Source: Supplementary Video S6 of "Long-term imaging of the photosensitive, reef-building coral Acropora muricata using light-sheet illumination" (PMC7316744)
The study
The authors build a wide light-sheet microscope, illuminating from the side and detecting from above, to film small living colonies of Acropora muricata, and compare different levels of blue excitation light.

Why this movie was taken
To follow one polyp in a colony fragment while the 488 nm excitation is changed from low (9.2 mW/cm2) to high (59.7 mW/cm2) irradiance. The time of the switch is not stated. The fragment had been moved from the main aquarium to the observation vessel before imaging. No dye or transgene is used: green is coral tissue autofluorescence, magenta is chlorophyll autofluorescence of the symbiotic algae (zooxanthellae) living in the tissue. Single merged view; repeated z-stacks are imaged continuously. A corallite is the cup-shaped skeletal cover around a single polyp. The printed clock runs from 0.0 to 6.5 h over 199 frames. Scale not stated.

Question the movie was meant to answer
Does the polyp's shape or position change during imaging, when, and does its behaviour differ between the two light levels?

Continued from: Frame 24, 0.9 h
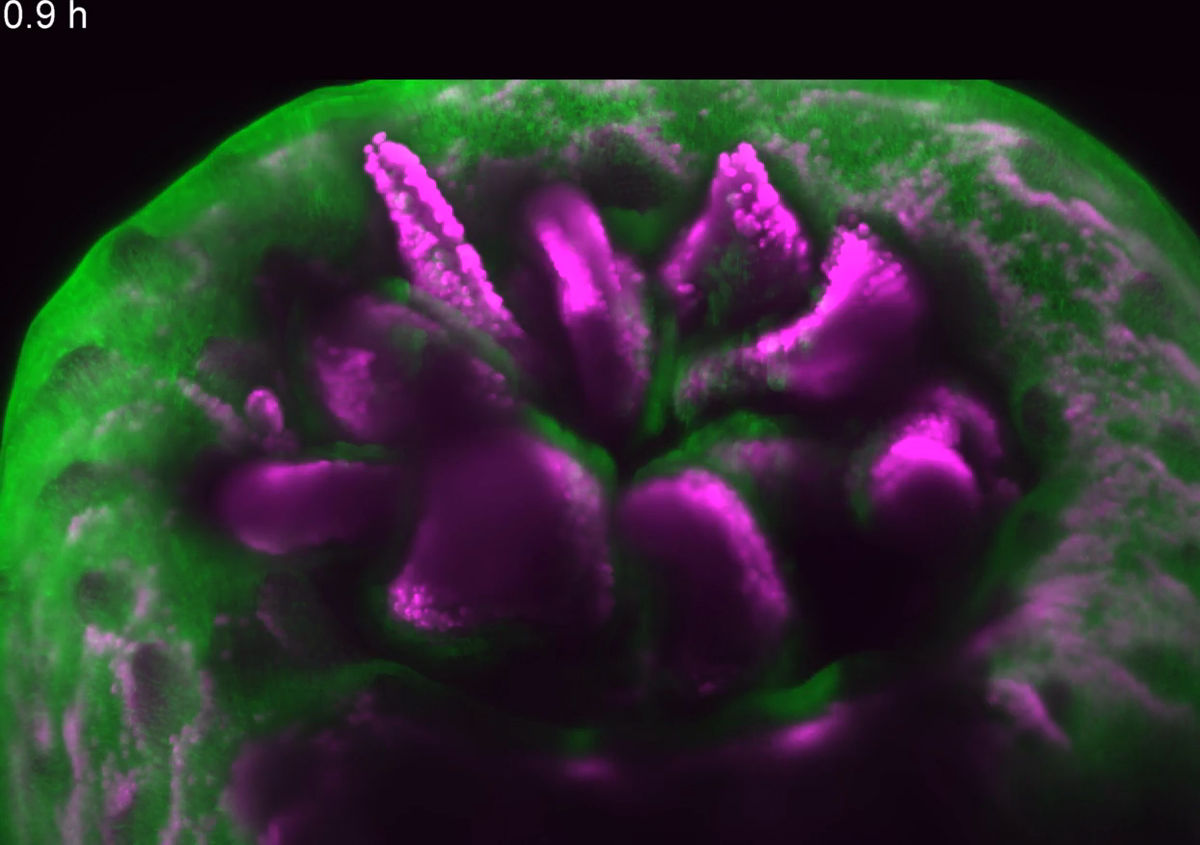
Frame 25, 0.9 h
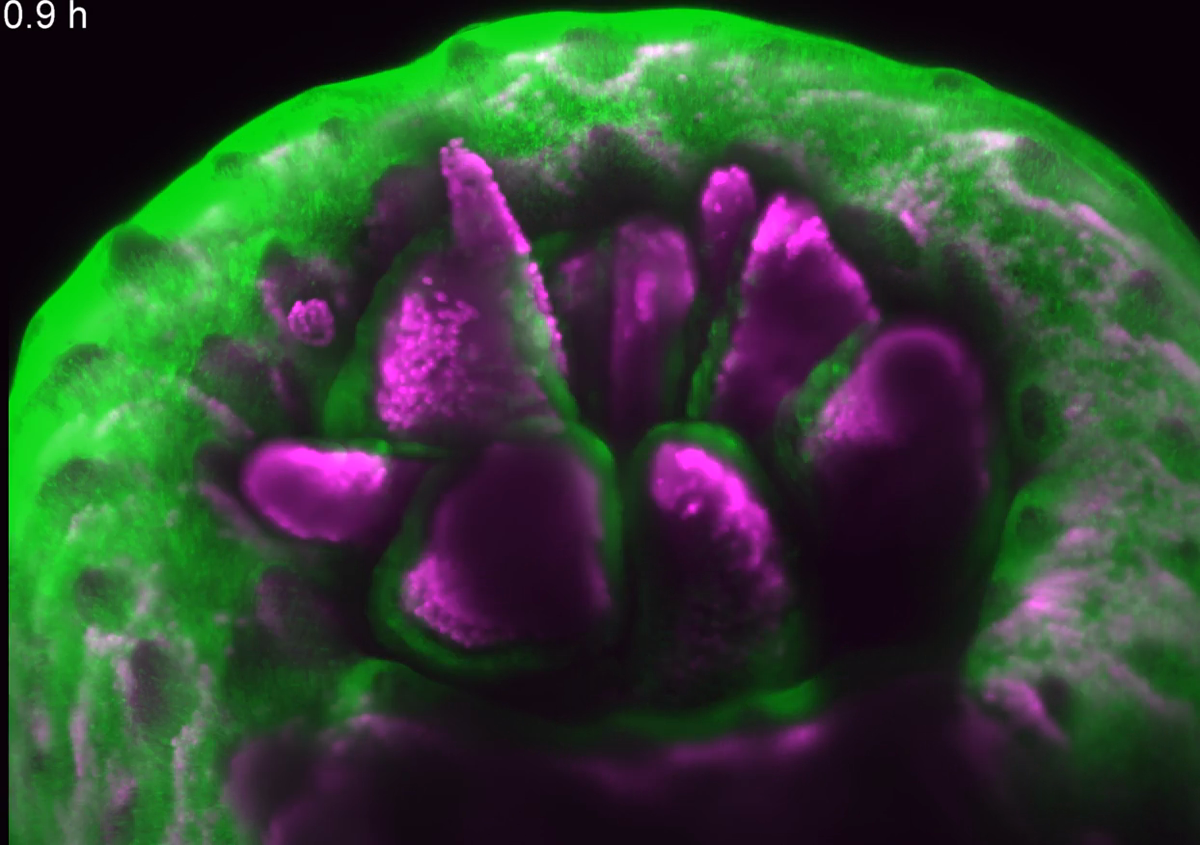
The polyp gathers its crown inward again while keeping it inflated, so the wide spread lasted only a few minutes at most. The slender tentacle that leaned toward the far rim now stands more upright over a broad, swollen neighbour, and on the opposite side a bent tentacle has given way to a plump, rounded lobe. The lobes close over the central gap, hiding the likely mouth region.

Retained water redistributed by uneven muscle contraction would explain this better than emptying, because most lobes stay full. On the swollen neighbour, the chlorophyll beads form a loose sheet of separate spots, probably single zooxanthellae or small clusters seen face-on in the gastrodermis.

Host autofluorescence now outlines several lobes more clearly, but it also rises by roughly a fifth to a third on the motionless side rims while chlorophyll there barely changes. The imaged field was re-set at the same moment, so this is probably an acquisition or display change and adds little to the epidermis reading. The newly visible far rim has the same cause and does not show growth.

The polyp remains extended, with no sign of sustained light avoidance.

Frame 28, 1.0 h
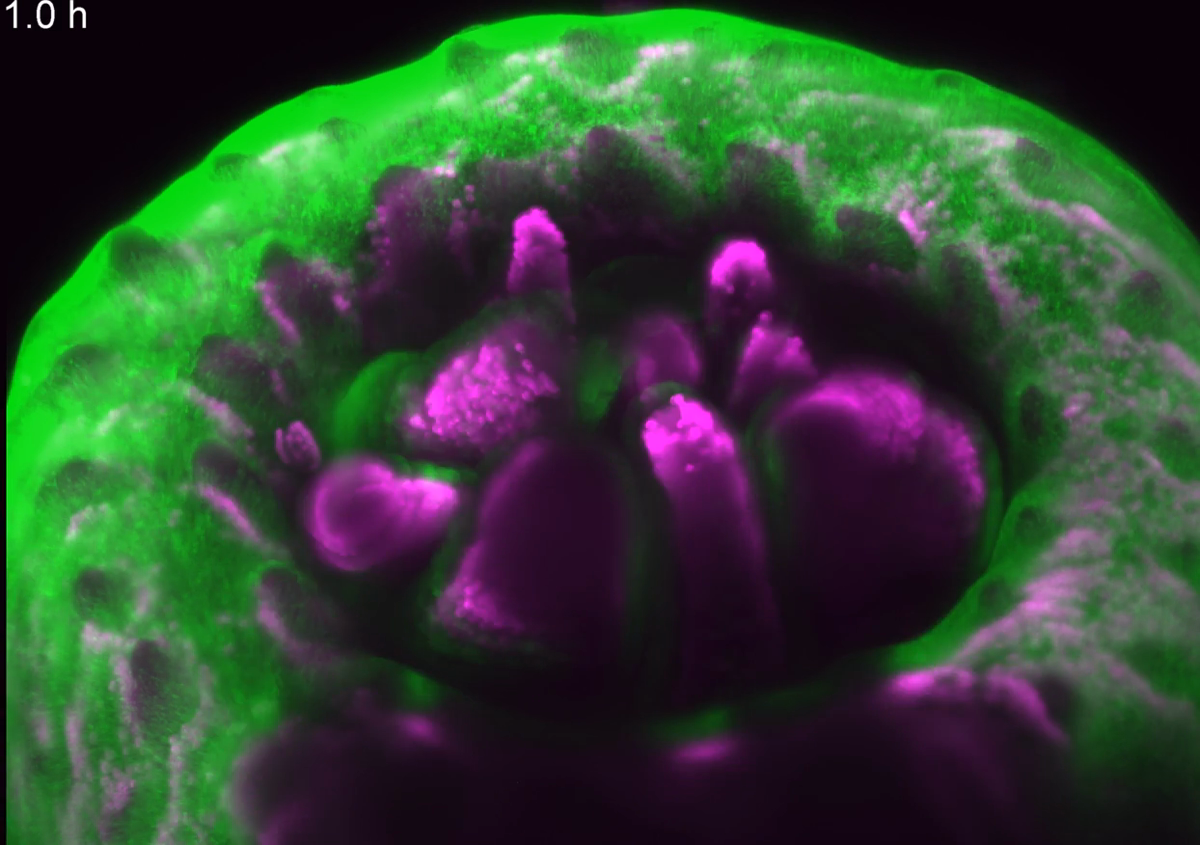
The polyp spreads its crown once more, then contracts, repeating the cycle without fully closing. Over the first two minutes or so the tentacles lengthen toward the far rim and part around the centre. They stay spread in the next stack, though already shifting, and within one further stack interval they shorten and gather, uncovering the far inner wall.

Retractor muscles probably shortened the body and tentacles together, since the crown drops as well as bending inward. Several lobes stay plump, so the polyp probably kept much of its water. Stacked crescents appear on the far tentacles just before the drop, and could record contraction folds or movement during the stack. A near lobe ends as a slender finger with zooxanthellae crowded at its tip.

A small algae-packed knob beside the wall shifts while the neighbouring skeletal bumps stay put, so it is probably another tentacle tip.

Such recurring, incomplete contractions fit spontaneous pulsing, but repeated light exposure remains possible.

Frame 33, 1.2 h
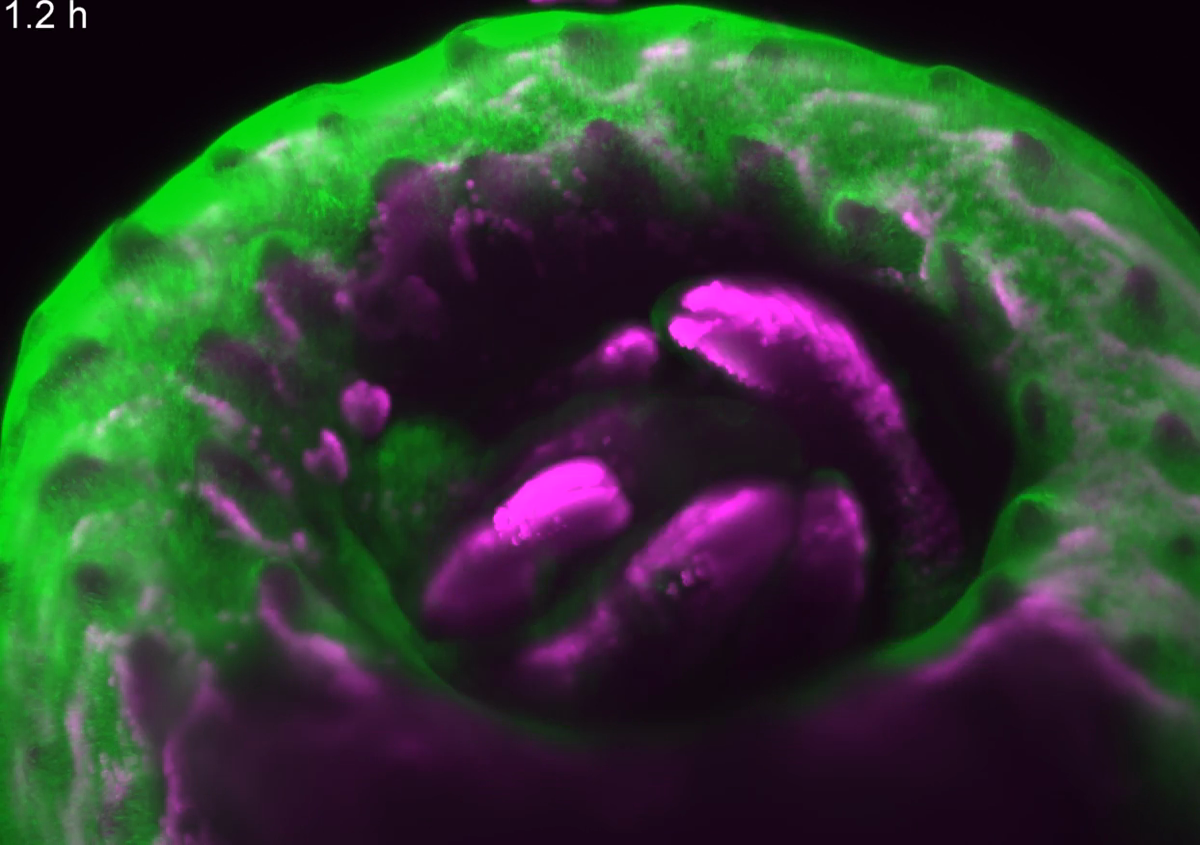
The polyp goes through another cycle, this time ending in a deep, incomplete withdrawal. Its far tentacles first lengthen, and the crown then holds nearly steady. Within one stack interval several tentacles shorten and twist, with a swirl near the wall that probably records motion during the stack. By the next stack the crown has rebounded: a tentacle at that wall swings upright and another stretches to the far rim. The crown then collapses within one further interval, leaving a few narrow lobes and exposing the inner wall.

Retractor contraction probably drives the drop. The curved, slender shapes of the remaining tentacles suggest lost water, though deeper parts may simply lie outside the light sheet.

The near rim stays dark although the crown is down, and one side of it loses nearly two thirds of its host signal during the collapse. Raised tentacles therefore cannot be its only shade; an obstacle outside the cup, such as a neighbouring polyp, or drift of the imaged volume probably contributes.

The rebound between contractions resembles pulsing, but a light trigger cannot be excluded.

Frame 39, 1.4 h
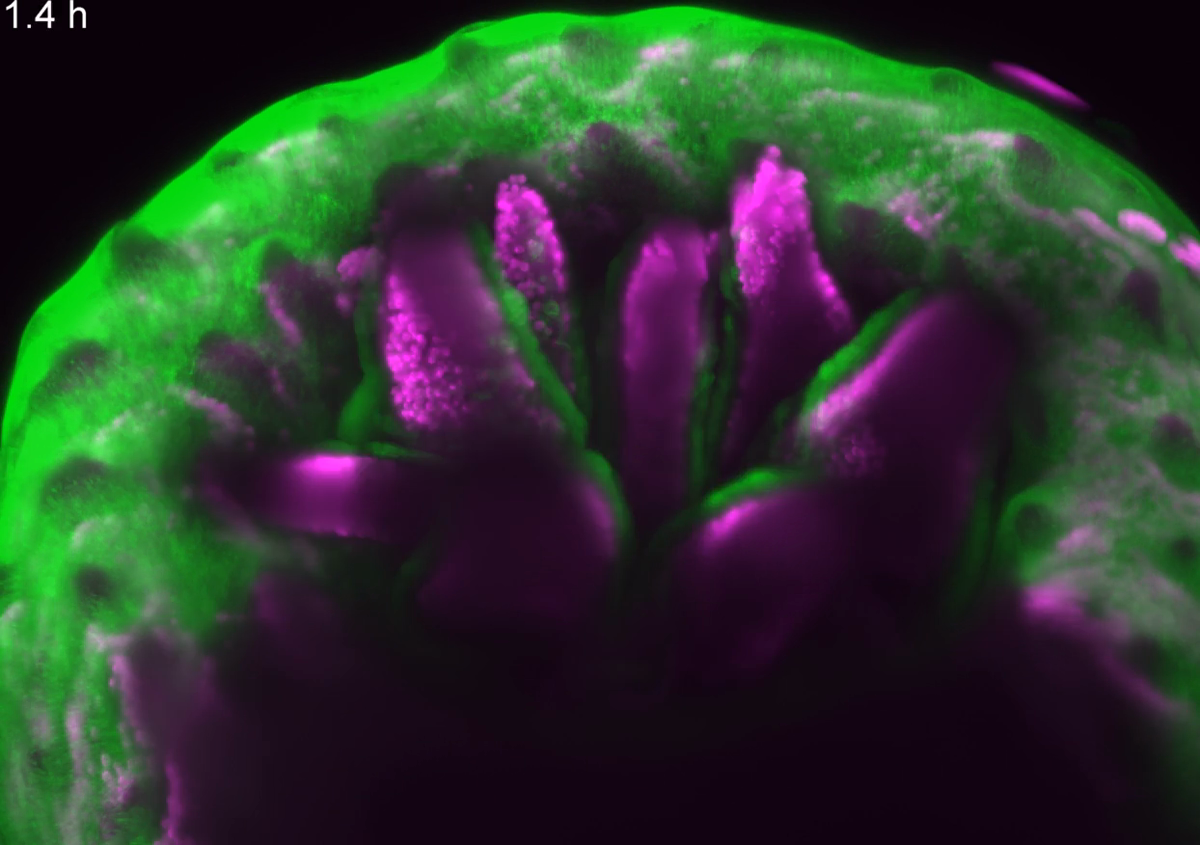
The polyp recovers from its deepest partial withdrawal so far in this series, then opens fully. Within one stack interval the slender lobes are replaced by plump ones, probably as the retractors relax and water held in the body refills the tentacles. For the next six minutes or so it extends more slowly, with far tentacles lengthening. A central tentacle then briefly dips, and within the last interval the crown splays outward, bases converging on the likely mouth region.

Beside one wall, a tentacle seen nearly end-on shows a chlorophyll ring around a dark centre, fitting algae-bearing gastrodermis around a hollow lumen; it ends lying outward. Small knobs along the algae-free epidermis may be stinging-cell batteries.

The near rim does not recover as the crown rises and goes on dimming slowly, continuing the loss that began at the collapse. The spread crown may add shade, but a lasting change in illumination or in the imaged volume fits better. Chlorophyll-rich bodies coming and going beyond the rim may be neighbouring polyps' tentacles.

Full reopening under continued imaging argues against lasting light avoidance.

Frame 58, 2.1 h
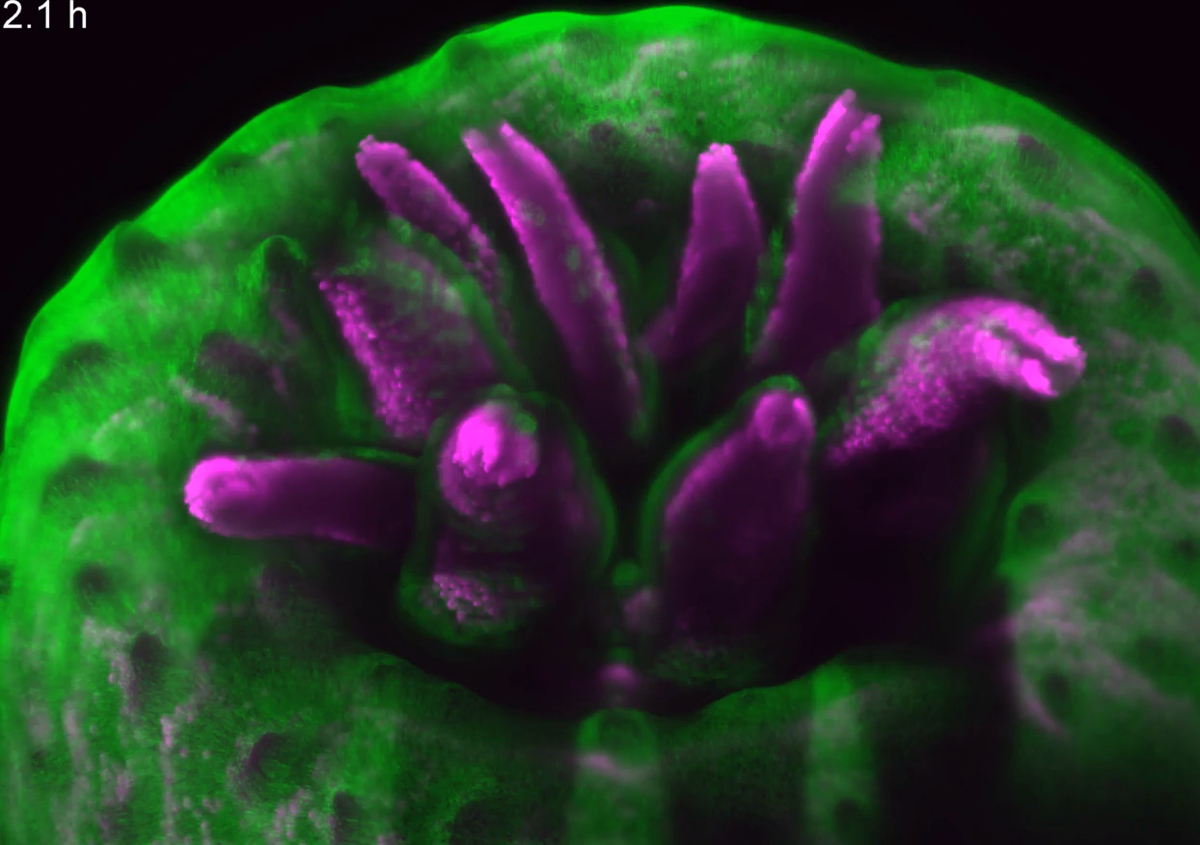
The polyp stays open, then stretches its crown into a wide fan of slender tentacles. Until about 1.9 h the far tentacles mostly sway, lean across one another and shorten briefly, one of them almost to a stub before it regrows. They then lengthen and separate, with tips reaching toward or over the rim. No collapse occurs in any stack.

Relaxing longitudinal muscles and redistributed gastrovascular water probably drive the stretching.

In the last stack at 2.1 h the near tentacles come into clear view, with algae-rich tips, one bent outward and one pointing upward. They did not emerge then: blurred, dark bulks already filled that side. The near rim, nearly black for over half an hour, lights up in the same stack, while chlorophyll on the motionless side rims falls by about a quarter. Illumination, stack range or display was therefore re-set. Bright strips behind gaps between tentacles suggest that light crosses from the far side.

The re-set could accompany the irradiance switch, but nothing in the frames reports the excitation level. The polyp remains extended across it, so it triggers no immediate withdrawal.

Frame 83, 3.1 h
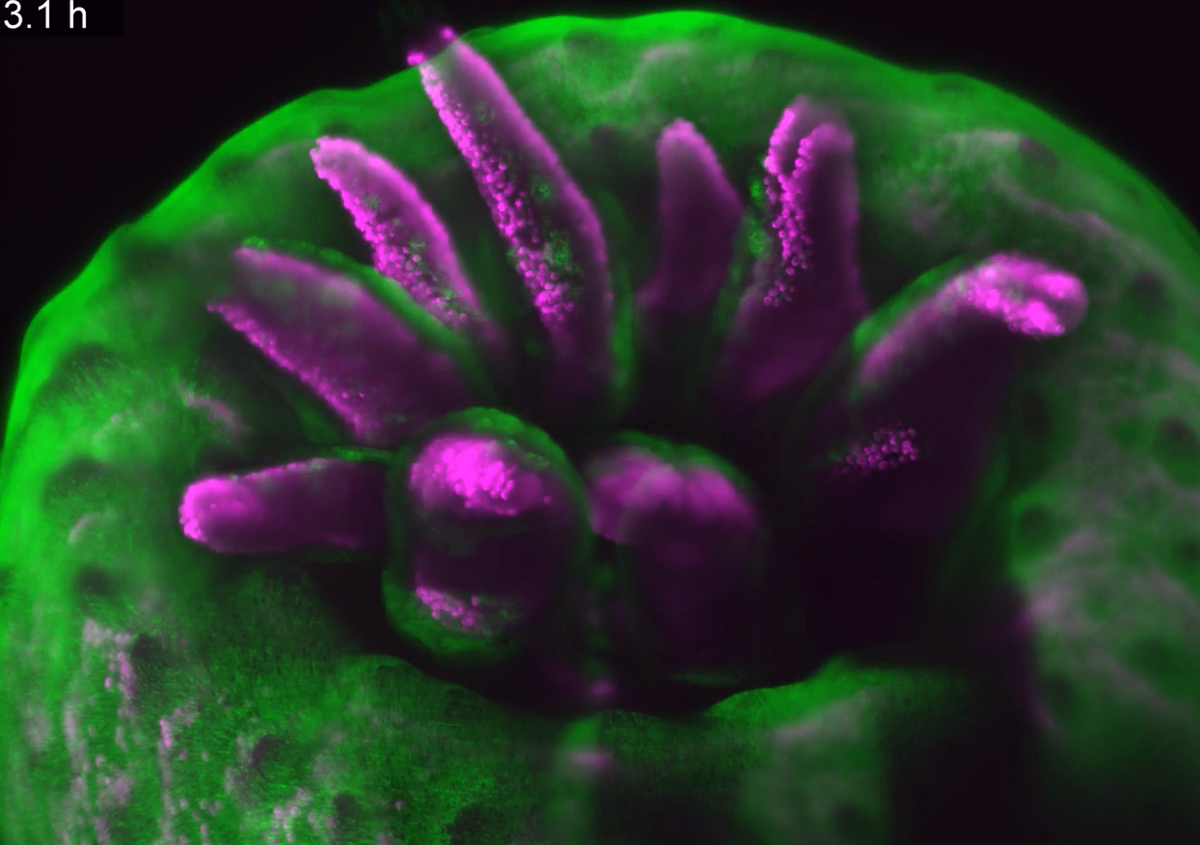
The polyp keeps its crown open for another hour and now moves tentacles individually, with no whole-crown collapse. Two right far tentacles contract to curled stubs within one stack at 2.2 h and regrow within minutes. The far crown otherwise stays spread: one tentacle stretches beyond the rim by 2.4 h, shortens by 2.8 h, then lengthens again. The two tentacles nearest the viewer are more active. One folds toward the near rim, then lifts and curls; its neighbour reaches across the centre, lies over it, and stands up again by 2.9 h. Both end as rounded lobes crowding the mouth region.

Local muscle contraction around retained water probably bends single tentacles, whereas the earlier whole-crown drops needed coordinated contraction. Inward bending resembles feeding movements, but no prey is seen.

Zooxanthellae now resolve as separate beads along the stretched flanks. Small algae-free clusters of host autofluorescence between them may be stinging-cell batteries seen face-on.

Chlorophyll steps up on motionless tissue at 2.4 h and down at 3.0 h, when stacks also become faster, so acquisition or display changed twice. Either change could accompany the irradiance switch, but neither proves it, and the crown stays extended through both.

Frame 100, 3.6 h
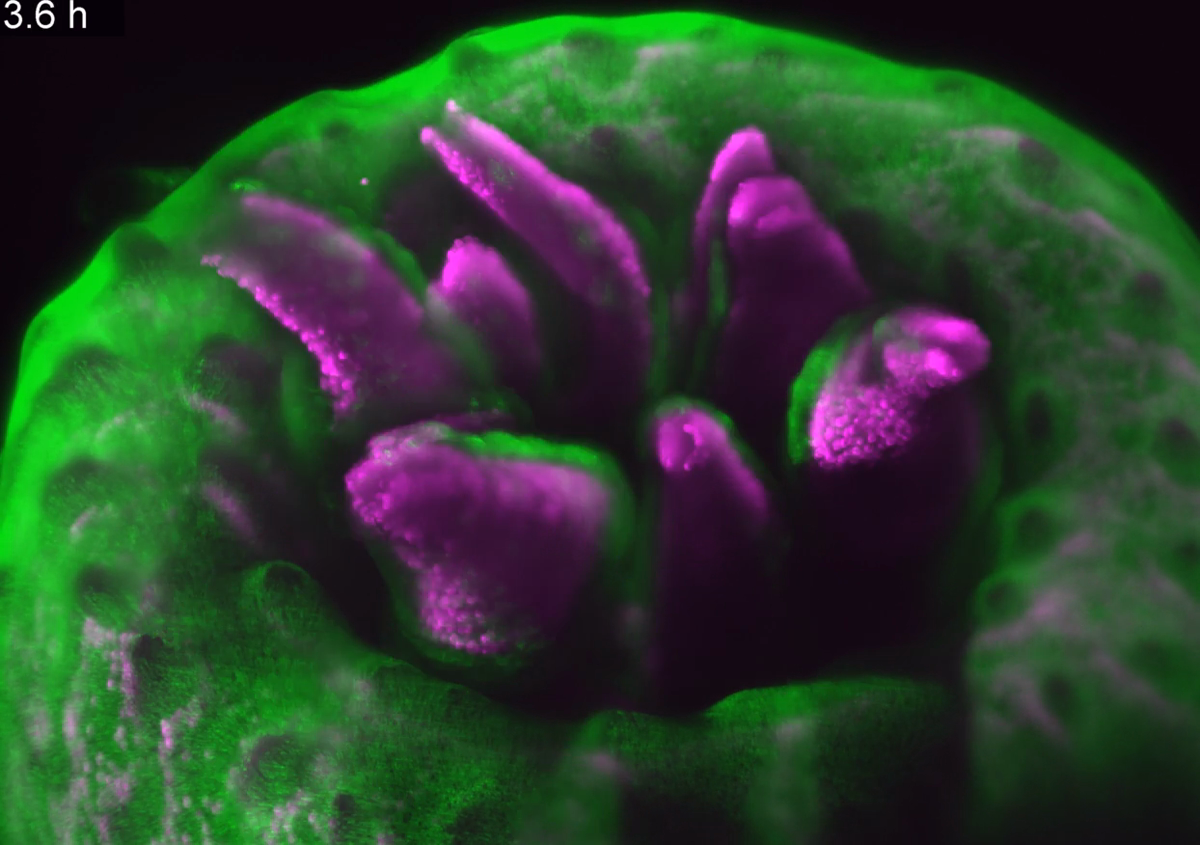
The polyp stays extended, but individual tentacles shorten in different parts of its crown, in no clear order. At 3.1 h a left far tentacle draws in to a ball and begins regrowing in the next stack. By 3.3 h one near the right wall curls into a rounded lobe and stays short. By 3.5 h the longest far tentacle has become a stub, and it is long again one stack later; at 3.6 h its slender neighbour is the short one. Meanwhile two near tentacles have given way to one broad lobe, so one has probably folded over or dropped behind the other.

Because adjacent tentacles change length out of step, each one's longitudinal muscles probably contract locally, pushing water into the shared gastrovascular cavity. Face-on beads where tentacles bend fit zooxanthellae packed in shortened gastrodermis.

A lone chlorophyll speck near the rim could be an expelled alga or debris, and does not show bleaching.

The crown is busier than at 3.1 h, which could be an early light response, but motionless tissue shows no brightness step in this interval, and ordinary tentacle activity fits equally well.

